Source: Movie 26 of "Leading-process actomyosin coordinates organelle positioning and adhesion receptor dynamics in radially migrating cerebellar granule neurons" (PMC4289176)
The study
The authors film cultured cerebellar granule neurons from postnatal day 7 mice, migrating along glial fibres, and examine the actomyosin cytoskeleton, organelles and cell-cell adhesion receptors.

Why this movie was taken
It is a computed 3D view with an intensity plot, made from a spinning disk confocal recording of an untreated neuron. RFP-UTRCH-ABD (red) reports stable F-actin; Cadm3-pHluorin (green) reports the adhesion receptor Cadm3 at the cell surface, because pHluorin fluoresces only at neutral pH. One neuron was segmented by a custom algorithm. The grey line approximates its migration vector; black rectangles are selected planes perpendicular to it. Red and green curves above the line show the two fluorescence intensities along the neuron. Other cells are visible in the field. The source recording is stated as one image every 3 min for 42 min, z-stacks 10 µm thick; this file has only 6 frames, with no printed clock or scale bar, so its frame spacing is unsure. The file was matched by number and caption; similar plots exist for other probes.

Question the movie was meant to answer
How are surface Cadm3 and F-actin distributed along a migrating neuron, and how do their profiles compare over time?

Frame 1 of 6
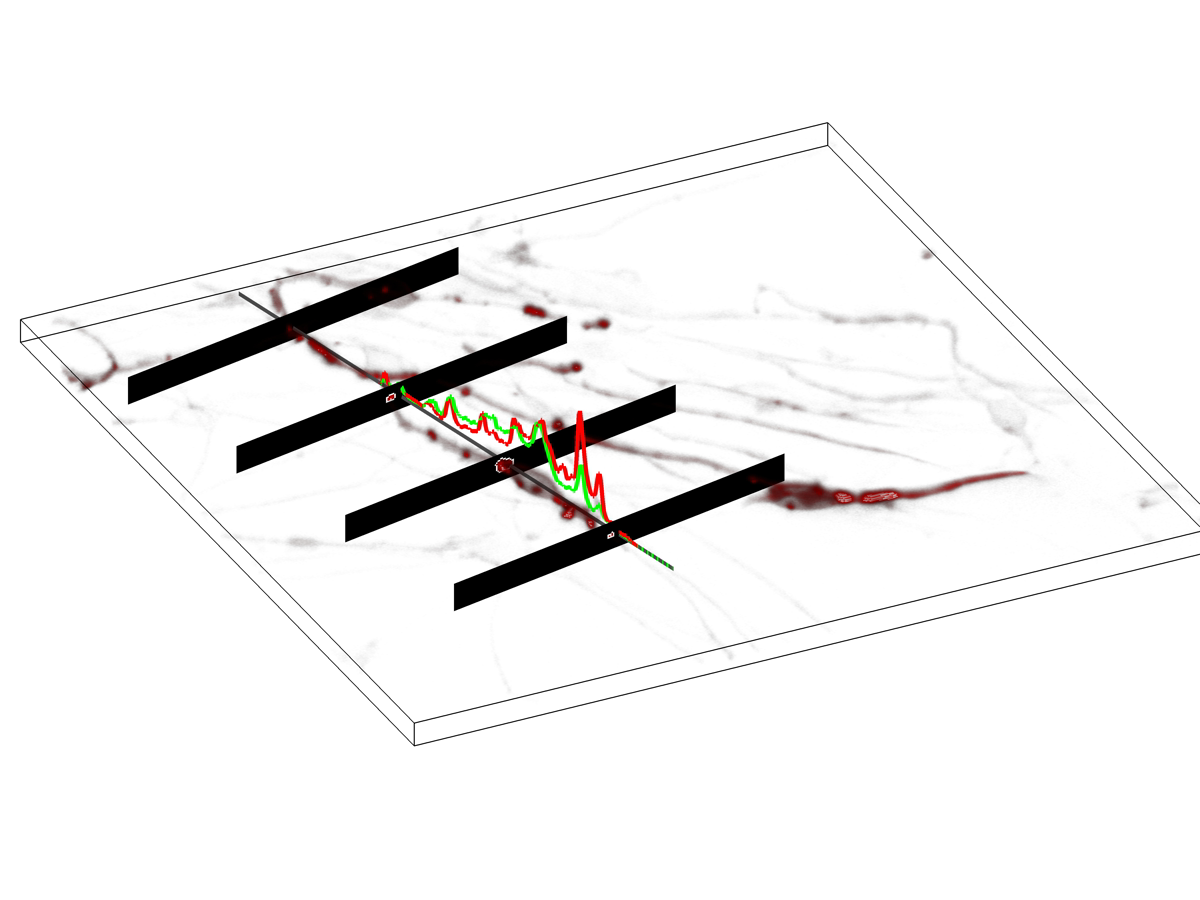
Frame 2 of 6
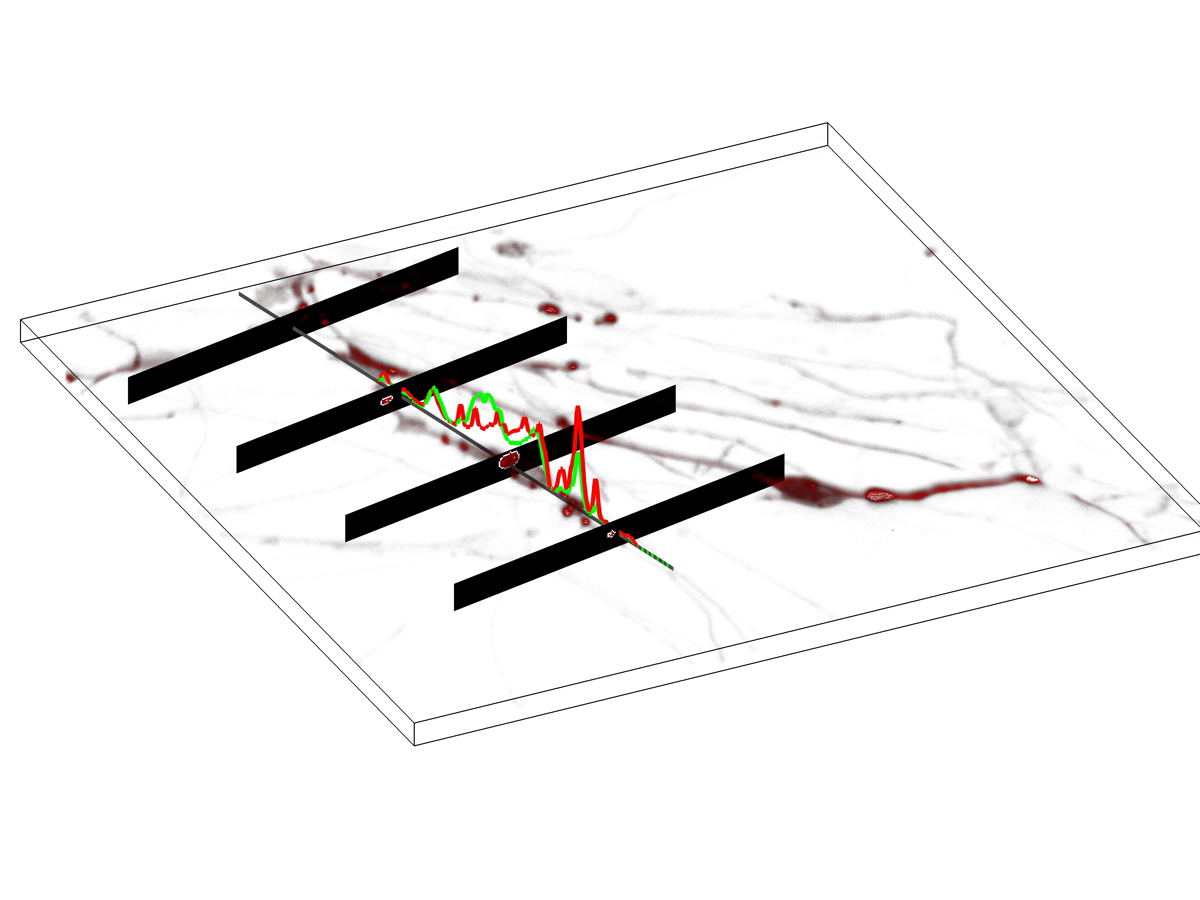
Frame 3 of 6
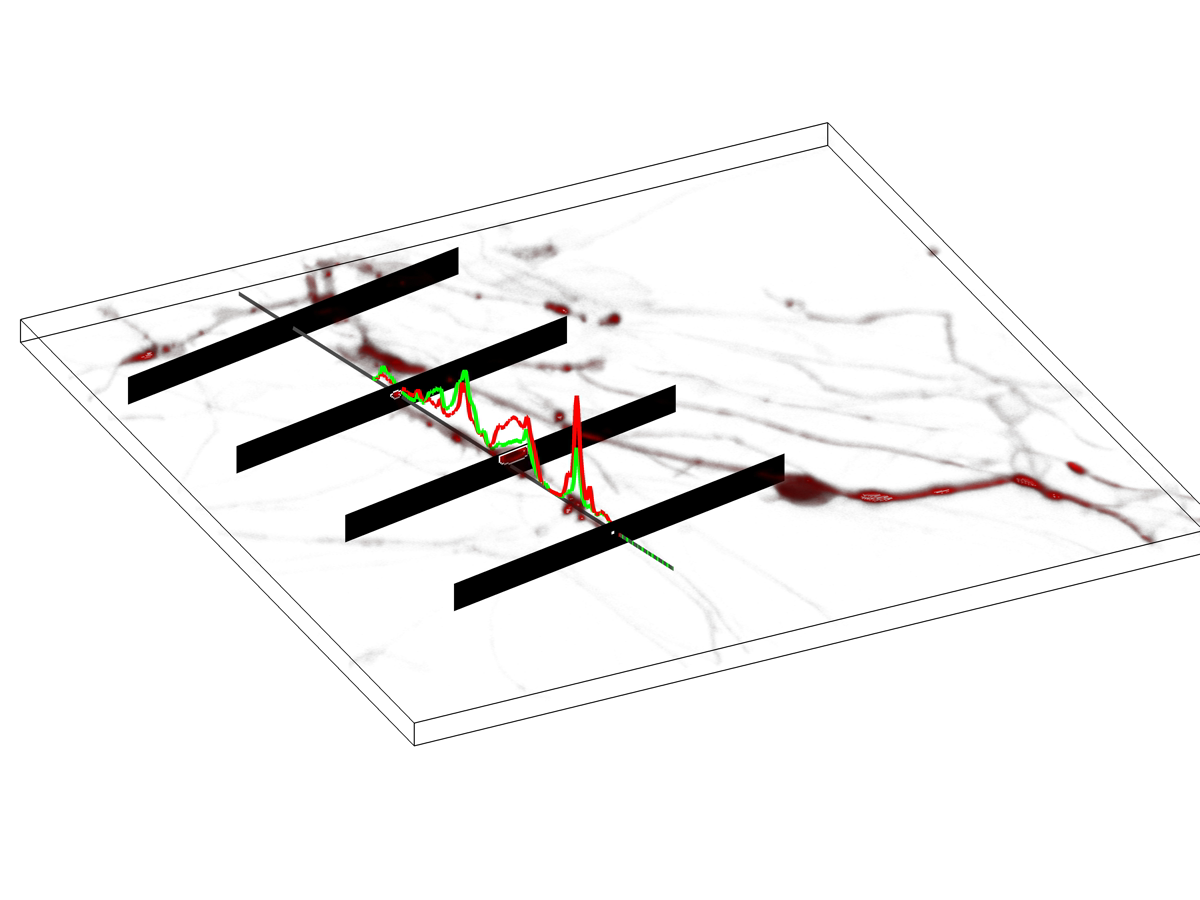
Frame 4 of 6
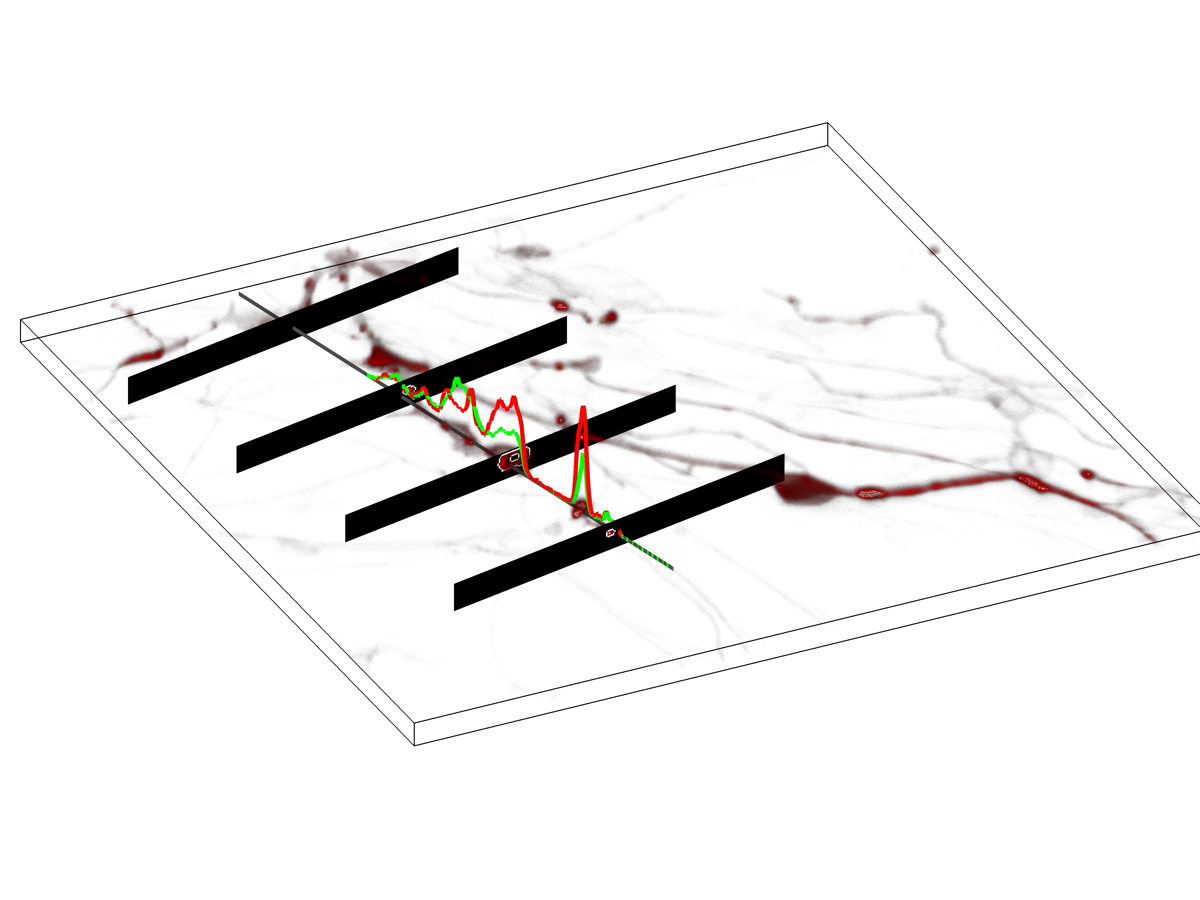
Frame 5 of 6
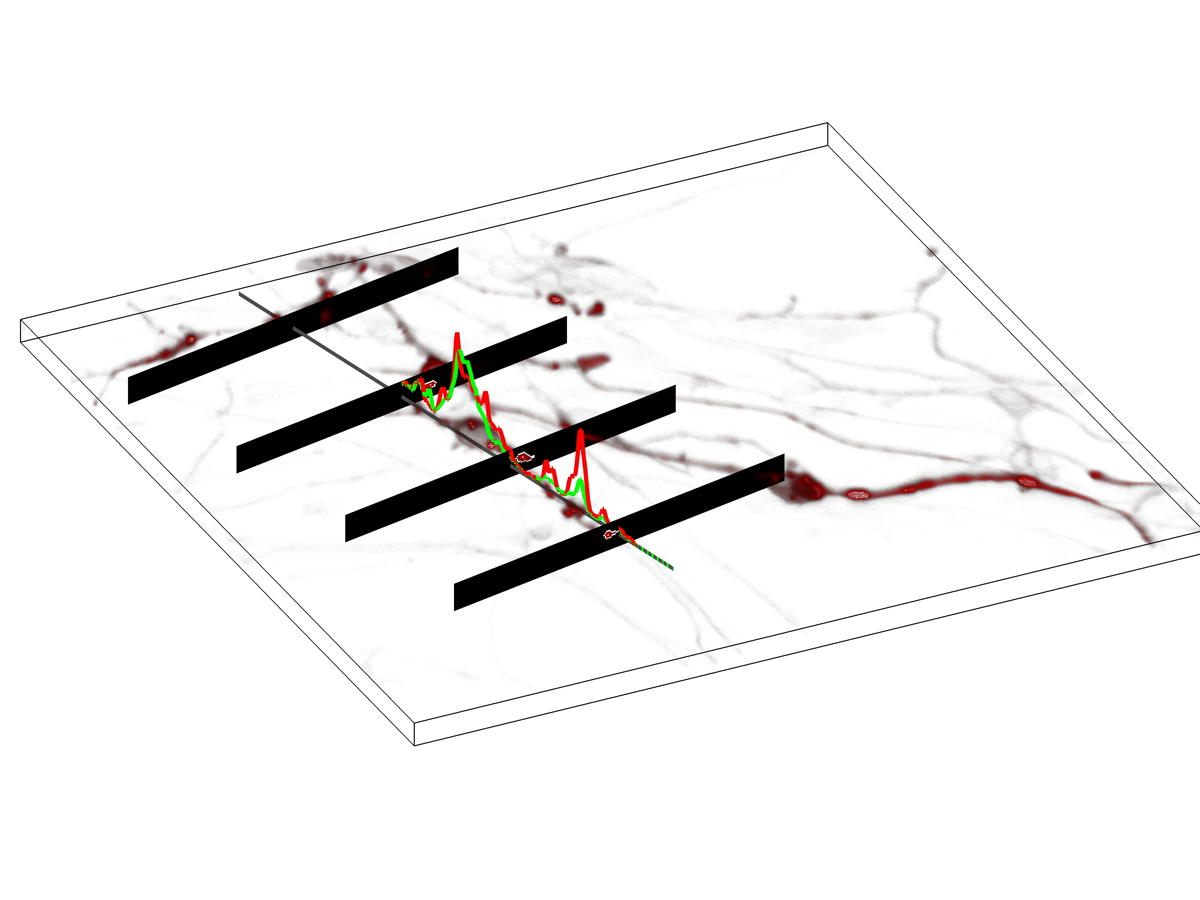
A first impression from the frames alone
Stable F-actin gathers ahead of the soma, shifts forward, and the soma later steps into that place. Frames show a broad F-actin hump ahead of the soma in frame 2, a narrower crest farther forward in frame 3, and a crest still there in frame 4. In frame 5 the soma occupies this site after its largest step. Earlier work places contractile actomyosin in the proximal leading process. Inference: the neuron may prepare an actin-rich destination before moving its soma. There is one step in one cell, and neither force nor myosin is reported.

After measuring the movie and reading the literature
Actin gathers ahead, then the cell body follows
In the one migrating brain cell that could be measured, a patch rich in actin filaments lay ahead of the cell body, moved forward and stopped, and the cell body then slid into that spot, as the source paper already describes in general; the plot movie's red and green curves appear to be swapped.

Does a migrating granule neuron gather stable F-actin ahead of its cell body before moving there? The order of events holds in the one cell that could be measured. Whether the actin prepares or causes the step is untested: no ablation, myosin, force or filler control exists for it.

Movie 26 is a rendered plot, so I used its source recording, Movie 25, the same neuron every 3 min with separate channels. First the F-actin crest in the proximal leading process moves forward about 8.5 um in 15 min while the soma's rear moves about 4.5 um. Then the crest stays roughly put while the rear advances about 14 um in 21 min and the soma fills the site. At its strongest the crest has 3.5-4 times the soma's mean RFP-UTRCH signal, although it is narrower.

Some measurements limit this. At the final site mean signal was already high before the crest arrived (80-119, peak 125), and the summed rise largely follows widening. The late crest position is partly constrained by my search window, although a run with looser windows still put it at rows 247-261. So 'gathers' is partly the widening of an already actin-rich process.

Two cautions concern the plot. In 6 of 6 frames its curves fit the recording better with colours exchanged: red follows Cadm3 and green follows F-actin. The broad hump in frame 2 is the green curve. Also, the six frames best match source frames 1, 4, 7, 9, 13 and 15, so the 'largest step' spans the longest gap and is little faster than the one before.

The best explanation is the known two-stroke cycle. The paper reports UTRCH enrichment in the proximal leading process, which widens before somal translocation, with forward F-actin flow, and Fig 8H plots this cell. A later study of these neurons reports leading-process F-actin before somal translocation. Two nearer originals could not be opened.

Repeats are by eye only. All 3 other cells show proximal actin before a forward move, but none gave a measurable lag and none clearly shows a parked crest. In Movie 27 a Lifeact-rich dilation exists while the soma stays back or retreats, which speaks against a prompt step following every such patch. Rear contraction, shown in olfactory interneurons, is not excluded.

What remains new is small: the timing of one cycle in one cell, and a warning about Movie 26's curve colours.

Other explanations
1. Volume filling or widening of an actin-rich process. FOR: mean red at the fixed site was already 80-119 before arrival and peaked at 125, while width and summed red rose. AGAINST: the crest itself is 3.5-4 times brighter per pixel than the soma though narrower, and red/diffuse green is about 3 times higher. Filler control cannot be run. About 0.2 as main cause; likely a contributor to the site's summed rise.
2. Plot artefact: curves sum or take the maximum inside a hand-thresholded segmentation and look colour-swapped. FOR: reading the red curve as F-actin is wrong here. AGAINST: the raw UTRCH channel shows the crest. About 0.05 for the core sequence; about 0.9 that the colours are exchanged.
3. Organelles enter the dilation first and actin merely surrounds them. FOR: Golgi enters the leading process before the soma moves in Movie 2. AGAINST: no organelle label here, untested. About 0.3 as contributor.
4. Rear contraction pushes the soma; the front crest is incidental. FOR: rear actomyosin activation in olfactory interneurons. AGAINST: no obvious rear UTRCH rise by eye as the soma advances, though trailing-process actin is visible in frames 11-13 and myosin was not imaged. About 0.15.
5. Uneven sampling exaggerates the last step. Supported; the actin-first order survives at full sampling.

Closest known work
PMC4289176 (source, opened): nearest; same cell and same sequence in general terms. Left over: the distances and times of this one cycle. PMC5331215 (Drebrin, opened in passages): same cell type and a UTRCH probe; leading-process F-actin evident before somal translocation and enriched proximally; cites leading-process contraction centres exerting force before somal translocation. Differs in probe focus and in not describing this cell. PMC11790904 (opened in passages): olfactory interneurons, rear actomyosin drives translocation; an alternative force site. PMC7490296 (review, seen in search a check, not opened). Solecki 2009 (PMC2737100) and He 2010 (PMC6634710) could not be opened; leads from a reference list only.

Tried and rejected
Reading F-actin from Movie 26's red curve: rejected, it tracks Cadm3. Same swap test on Movie 22 (JAM-C): weakly favours a swap (10.70 against 10.02), not decisive. First soma-rear finder failed in source frames 11, 13, 14; redone from hand-set starts. Lag in Movies 2, 21, 27: segmentation too poor. A uniquely large frame 4-5 step: weakened by uneven sampling. A strong local rise of F-actin concentration at the destination: not supported, mean red there rose little.

